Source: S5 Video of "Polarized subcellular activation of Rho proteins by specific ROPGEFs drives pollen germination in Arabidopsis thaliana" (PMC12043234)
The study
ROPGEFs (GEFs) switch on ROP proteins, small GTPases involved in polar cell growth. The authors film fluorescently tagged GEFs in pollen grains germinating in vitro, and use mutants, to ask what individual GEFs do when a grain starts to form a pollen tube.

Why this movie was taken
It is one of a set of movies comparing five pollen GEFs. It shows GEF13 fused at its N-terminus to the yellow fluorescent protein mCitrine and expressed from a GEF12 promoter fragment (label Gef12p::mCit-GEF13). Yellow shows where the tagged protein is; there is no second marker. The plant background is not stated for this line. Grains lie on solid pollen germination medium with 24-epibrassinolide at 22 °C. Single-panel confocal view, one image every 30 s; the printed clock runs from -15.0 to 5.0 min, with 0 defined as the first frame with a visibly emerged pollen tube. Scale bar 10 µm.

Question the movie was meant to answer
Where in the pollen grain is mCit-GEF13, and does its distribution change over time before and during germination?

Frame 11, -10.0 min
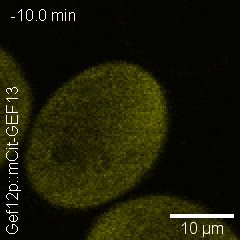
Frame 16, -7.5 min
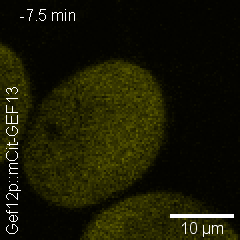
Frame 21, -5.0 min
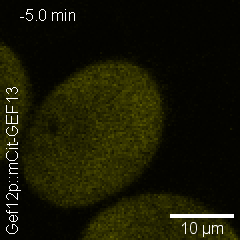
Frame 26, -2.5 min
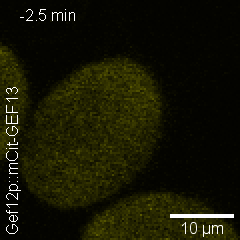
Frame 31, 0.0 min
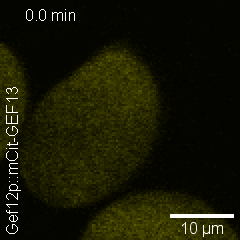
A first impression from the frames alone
GEF13-rich cytoplasm moves around the rim and settles at the future tube end minutes before emergence. Seen: GEF13 becomes richer along the outer flank from about -11.5 min. The rich zone shifts toward the free upper end, where the surplus remains from about -4.5 min, and the tube emerges there at 0 min. The gradient is several micrometres deep with no membrane line. Established: other work describes actin rotating along the grain's edge before germination, followed by a collar-like structure at the site (PMC11211427). Inference: bulk cytoplasm may already be polarised before growth, so even a GEF with no visible membrane patch can appear enriched at the future site. The halt could mark a switch from rotating to site-focused actin. One grain and a focus change limit confidence.

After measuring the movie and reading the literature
Tagged GEF13 turns lopsided; its settling is doubtful
In the one pollen grain filmed, the diffuse GEF13 signal became richer on one side and that side spread toward the future tube end, but the last step that put it exactly there was unequal dimming everywhere, not a gain at the tube end, and its cause is unknown.

Before a pollen tube emerges, the grain must choose a side. The reader proposed that GEF13-rich cytoplasm travels round the rim and stops at the future tube end minutes before growth. The decisive tests, a z-stack and an inert cytosolic marker in many grains, do not exist here, so the cause is untested in this one grain.

The early change is there. At -15 to -12 min the signal is a rim around a dim centre. By frames 10-12 the right rim has gained 23% and the zone beneath it 35%, while the grain mean rises only 4% and the neighbours stay level. The rich zone then widens toward the tube end, and its direction moves from about 135 to 45 degrees off the tube. The simplest reading, inferred, is that an organelle-rich or nuclear area moves aside and soluble protein fills the other side. Outline size is steady, but the tube-end edge softens over the same frames, so a tilt cannot be ruled out.

The settling is weaker than it looks. Between frames 21 and 22 the direction jumps from 45 to 5 degrees off. Around that step the grain loses 15%: the tube sector loses 11%, the right rim 20%, the lower right rim 27%. The tube end becomes the richest place by losing least. A small dark spot vanishes, as a focus or tilt change would produce, yet two versions of an edge-width test disagree. In the reader's favour, the surplus then holds within 6 degrees of the tube until emergence.

Other movies, one grain each, give mixed support. A rim shift that halts occurs in 1 of 6: GEF11, a membrane-patch protein whose drift the paper reports. It is absent in 5 of 6. A surplus facing the tube throughout is seen in 4 of 6, only two of them non-accumulating proteins (ROP1, GEF8dC). GEF12, the nearest match, is 23-65 degrees off.

The source paper already reports patch drift and a cytosolic ROP rise, and plots a GEF12 rise toward the site; it calls GEF13 non-accumulating. Its only GEF13 panel, S2 Fig B, does not look like the movie at the same printed time. Actin rotation and nuclear shift are published, as is early vesicle polarity.

What remains new is small: a broad shift of a non-patch GEF in 1 of 1 grain, not seen in the single GEF12 movie, with an ambiguous last step.

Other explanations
(a) Focus or tilt throughout: about 27%. For: grain mean -15% in one step, dark spot lost, tube-end edge softening from frame 8 on; the lower-right neighbour dims too (-11%; level r = 0.91 over frames 1-26 but frame-to-frame r = 0.15). Against: outline steady, grain mean +4% and neighbours flat during the early one-sided gain, left neighbour only -3% late.
(b) Actin-driven rim rotation that halts at the site: about 18%. For: peak slides 15 to 65 deg in 5 min; surplus then holds within 6 deg of the tube for 4.5 min; a comparable slide occurs in the GEF11 movie; actin rotates at the grain edge. Against: trailing edge does not follow, dark area moves the other way, tube sector loses 11% at the final step, no shift in 5 of 6 other movies.
(c) GEF13-specific weak recruitment to the site: about 5%. For: sister proteins accumulate there. Against: no membrane line seen, broad zone, ROP1 and GEF8dC also have tube-side surplus.

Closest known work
Nearest: PMC12043234 itself (opened): GEF8/9/11 patches drift to the site, and ROPs rise moderately in the cytosol there. Left as new: the same kind of shift in a protein it calls non-accumulating, broad and without a membrane line, in 1 grain.
PMC11211427 (opened): actin rotates at the edge, a collar forms, the nucleus shifts opposite; mentions cytoplasmic circulation driven by actin. Differs: no soluble-protein gradient in the passages read.
PMC4404733 (opened): ARO1-GFP vesicles peak under the future site 18 and 12 min before germination and actin polarises beforehand. Differs: vesicle-bound marker.
PMC11712023 (opened): VPS13a-Venus, first even, intensifies at the future site; enlarged vacuoles form opposite. Differs: different protein, no shift along the rim in the passages read.
PMC5225640 (abstract only): SEC3A marks the site.

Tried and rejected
First watershed masks merged with the left neighbour and cut the bulge; replaced by ellipse fits. Text-covered pixels were left out. The edge-width focus test gave different answers in two versions, so it is not used as proof; my earlier statement that late blur marks a focus change is withdrawn. SVD of the rim kymograph (74, 16, 7%) does not separate travel from exchange. R-GECO1 rejected as an inert control. An earlier count of 0 of 4 movies with rim shift became 1 of 6 once GEF11 and GEF8 were measured. Not possible: neighbour rim/core (cropped), z-stack, second marker.

